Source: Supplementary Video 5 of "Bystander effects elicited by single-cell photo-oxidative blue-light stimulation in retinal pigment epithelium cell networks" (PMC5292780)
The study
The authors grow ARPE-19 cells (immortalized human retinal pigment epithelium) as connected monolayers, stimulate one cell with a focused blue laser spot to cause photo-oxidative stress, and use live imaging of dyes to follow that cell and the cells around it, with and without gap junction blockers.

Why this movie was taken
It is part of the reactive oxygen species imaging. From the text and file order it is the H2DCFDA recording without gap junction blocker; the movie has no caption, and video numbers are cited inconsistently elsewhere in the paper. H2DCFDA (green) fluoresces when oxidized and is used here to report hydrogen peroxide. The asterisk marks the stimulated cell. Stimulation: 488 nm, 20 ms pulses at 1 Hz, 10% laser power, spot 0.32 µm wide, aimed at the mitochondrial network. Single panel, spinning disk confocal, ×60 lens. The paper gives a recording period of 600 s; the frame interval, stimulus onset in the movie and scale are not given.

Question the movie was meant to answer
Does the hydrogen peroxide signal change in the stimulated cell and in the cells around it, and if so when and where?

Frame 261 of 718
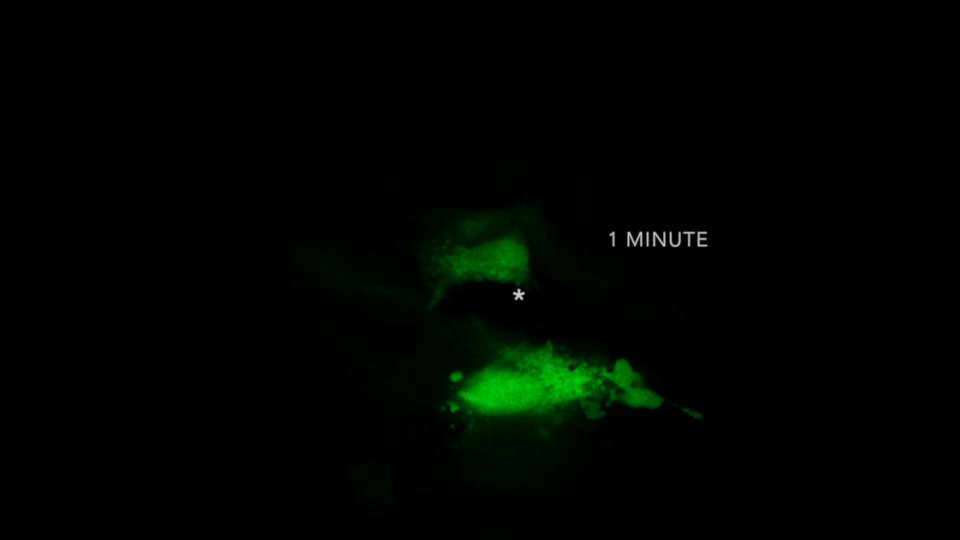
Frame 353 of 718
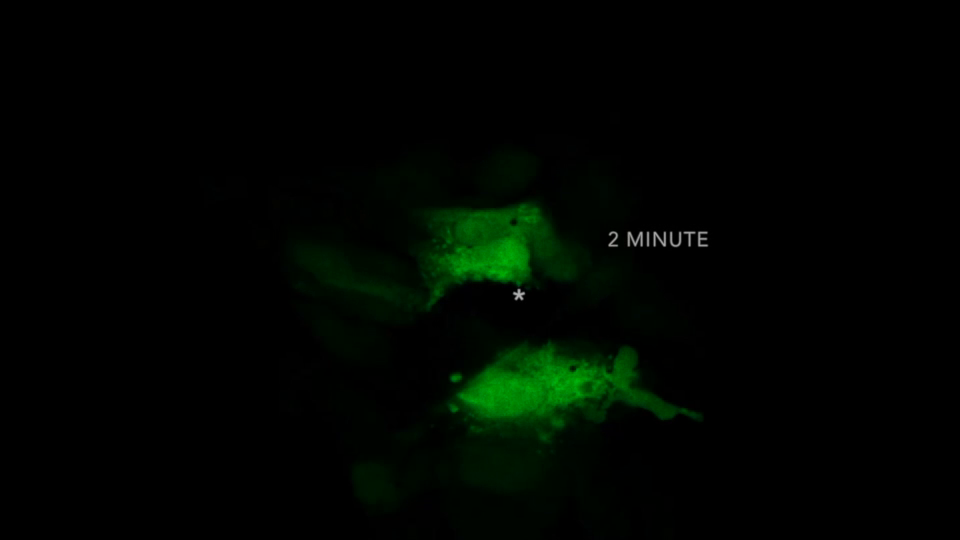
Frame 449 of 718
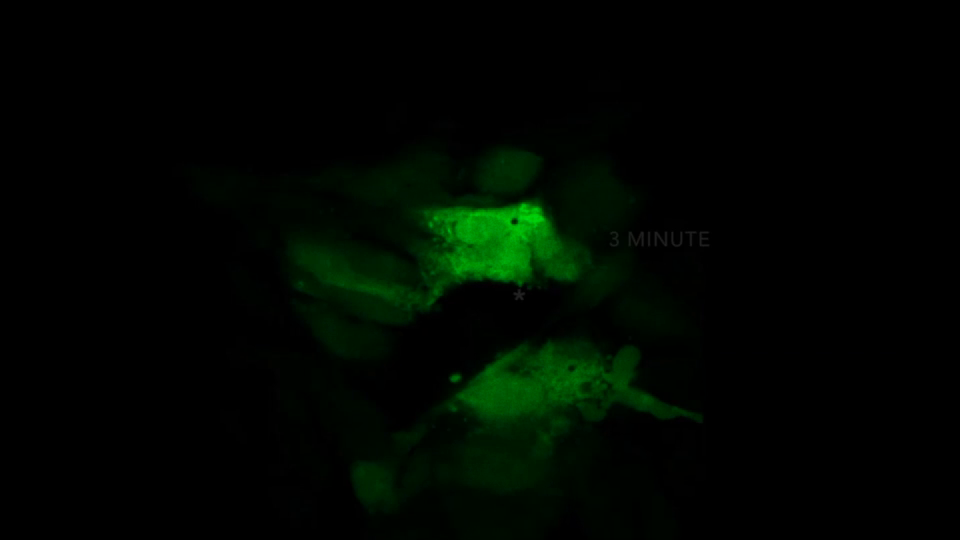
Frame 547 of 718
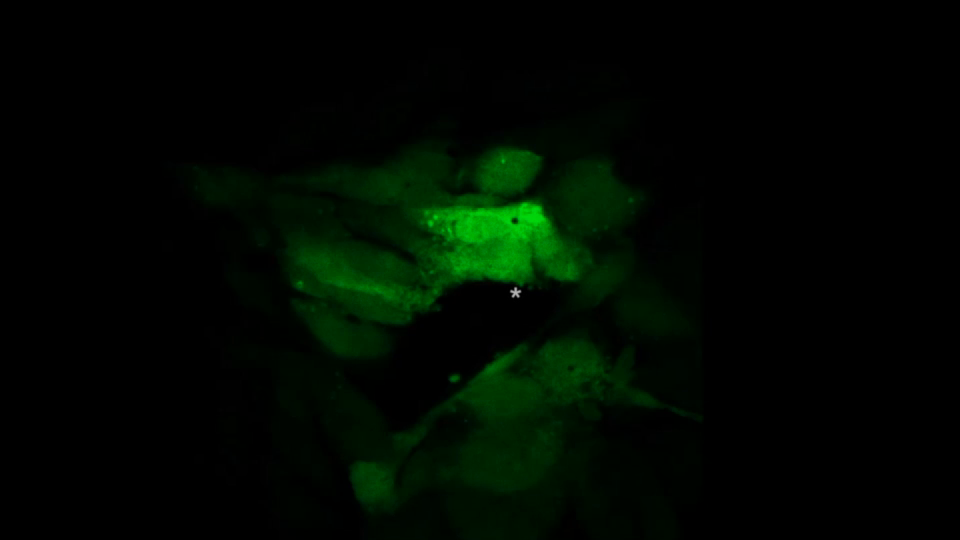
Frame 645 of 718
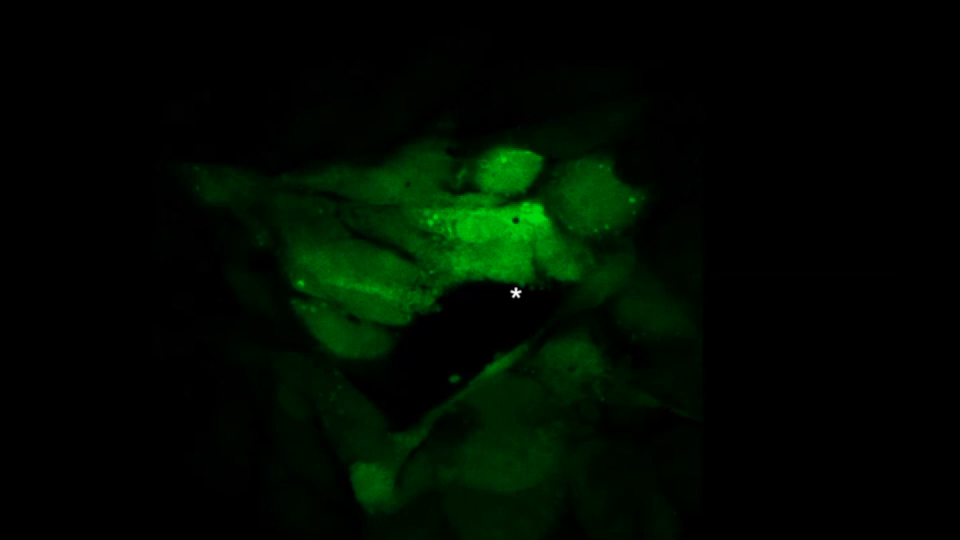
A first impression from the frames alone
The first responder leaves a sharp dark footprint that coupled neighbours never refill. From about 261 onward the area that lit first is nearly black, and from 425 to 717 bright neighbours outline it with almost fixed margins. If open gap junctions carried DCF, or if peroxide reached intact probe there, some signal should return over several minutes. Its absence suggests that the junctions to this cell closed, that its membrane is leaky so dye cannot build up, or that its contents were lost. Sealing off an injured cell while the neighbours still become oxidized would mean the signal crossed before closure or travelled outside cells.

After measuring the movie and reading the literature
Stimulated cell and one neighbour go dark
The dark patch left after one retinal pigment cell is hit by a blue laser spot appears to be two cells, the hit cell and a neighbour, which light up in turn, fade and stay dark; lost dye is the simplest reason, but leakage was not tested.

The dark patch is real, and it was not an empty gap: 90% of it was lit before it went black. The first reader saw one cell where there appear to be two. A small cell at the asterisk lights near frame 95 and peaks at 109. A second body below-left starts near 107, peaks at 161 and reaches the display floor by about 417. A dip separates them. The bright lower cell fades too, to 12%. The rest of the rim keeps 97-99% of its peak. Blacks are clipped, so 'black' is not zero dye.

What cannot be tested here comes first: there is no membrane-integrity dye, no transmitted light, no marked laser spot and no junction test. Leakage is an inference.

For the stimulated cell it is a good one. It loses signal in all five movies where it can be resolved, this one and four of the five others opened. With the gap junction blocker it empties just the same, so absence of refill cannot show that junctions closed. A nucleus stays visible at 10 minutes in Video 7, and the paper reports a condensed nucleus by 12 minutes. The red-dye loss may be only mitochondrial depolarization, which the paper plots.

For the neighbour the evidence is thinner and mixed. A neighbour also fell below baseline in Video 1, with Fluo8. In Video 6 neighbours fell only partly. In both CellRox movies the neighbours I measured kept or gained signal, and the paper counts almost no neighbour death before 12 hours. If the laser were draining the second cell through the first, loss should be fastest near the spot; it was slowest there (half-life 60 frames near, 37-38 far), though overlapping glow weakens that test. The laser may also have touched this body directly. I put leak in this neighbour at about 55%.

The paper prints the footprint in Fig 2a and plots the fall in Fig 2b, including one neighbour trace that fits, but does not discuss either. Against me, its vehicle trace for the stimulated cell settles near 1.5, while the movie shows black; I cannot explain this. Membrane damage within 15 minutes in exposed and surrounding cells is already known after focal photosensitizer activation. What remains new is small: a second body in this footprint empties within minutes without an added sensitizer. Propidium iodide in the first five minutes, with the laser spot marked, would decide it.

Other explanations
1. Laser bleaching or FLIP drain: about 12% for SC, 10% for N1. For: spot hits SC at 1 Hz; could drain coupled N1. Against: if N1 drained through SC, loss should be fastest near SC; measured half-life is longest there (60, 50, 40, 37, 38 frames from near to far; N2 207 near, 142-155 beyond). Caveat: glow from SC and N2 overlap may lengthen near values. N1 also brightened while SC fell.
2. Junction closure as cause of the dark: under 5%. It does not remove dye already inside; blocker movies show the same.
3. DCF moved from SC to neighbours: not the sole source. Displayed integrals: SC about 60k, N1 154k, N2 1,226k; display may be non-linear.
4. Pre-existing hole: rejected (90% lit first).
5. Focus loss: about 5%; margins fixed, neighbours sharp.
6. Transporter efflux or dye chemistry in an intact cell: about 10% for N1. Hepatocytes kept about 50% DCF at 20 min, slower.
7. N1 also touched by the laser, or part of the same cell: about 15% for N1. Spot not marked; the Fig 2a asterisk sits between the two bodies. Against: separate outline and later onset.

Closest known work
Nearest: PMC6829494 (opened, passages): after focal photosensitizer activation in one melanoma cell, membrane integrity was impaired within 15 min in the exposed and surrounding non-irradiated cells. Same kind of event, tested with viability dyes; differs in cell type and added sensitizer.
PMC5292780 (source, opened): footprint printed and SC fall plotted; no mention of two cells or of early neighbour loss.
PMC5680572 (same authors, opened): 'rapid cell death' of the central cell, 'slow cell death' of neighbours.
PMC6230929 (opened, passages): intense light permeabilizes yeast with expulsion of contents; no neighbours.
PMC8147027 (opened, passages): DCF crosses membranes and is poorly retained.
Left as new: only that the footprint here includes a second body that lights later and loses its signal within minutes, without added sensitizer.

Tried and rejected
Whole-hole threshold mask leaked into N2's dim side; its area (19,041 px) and trace are not used, a cropped mask is. Dark area over time merged with background before frame 600. First Video 8 ROIs missed the SC; re-placed from the images, they show loss. Video 7 scene-mean control failed for memory. SC mask contains the asterisk, giving periodic bumps; small ROIs used instead. Video 9 too small, with display gain changes.

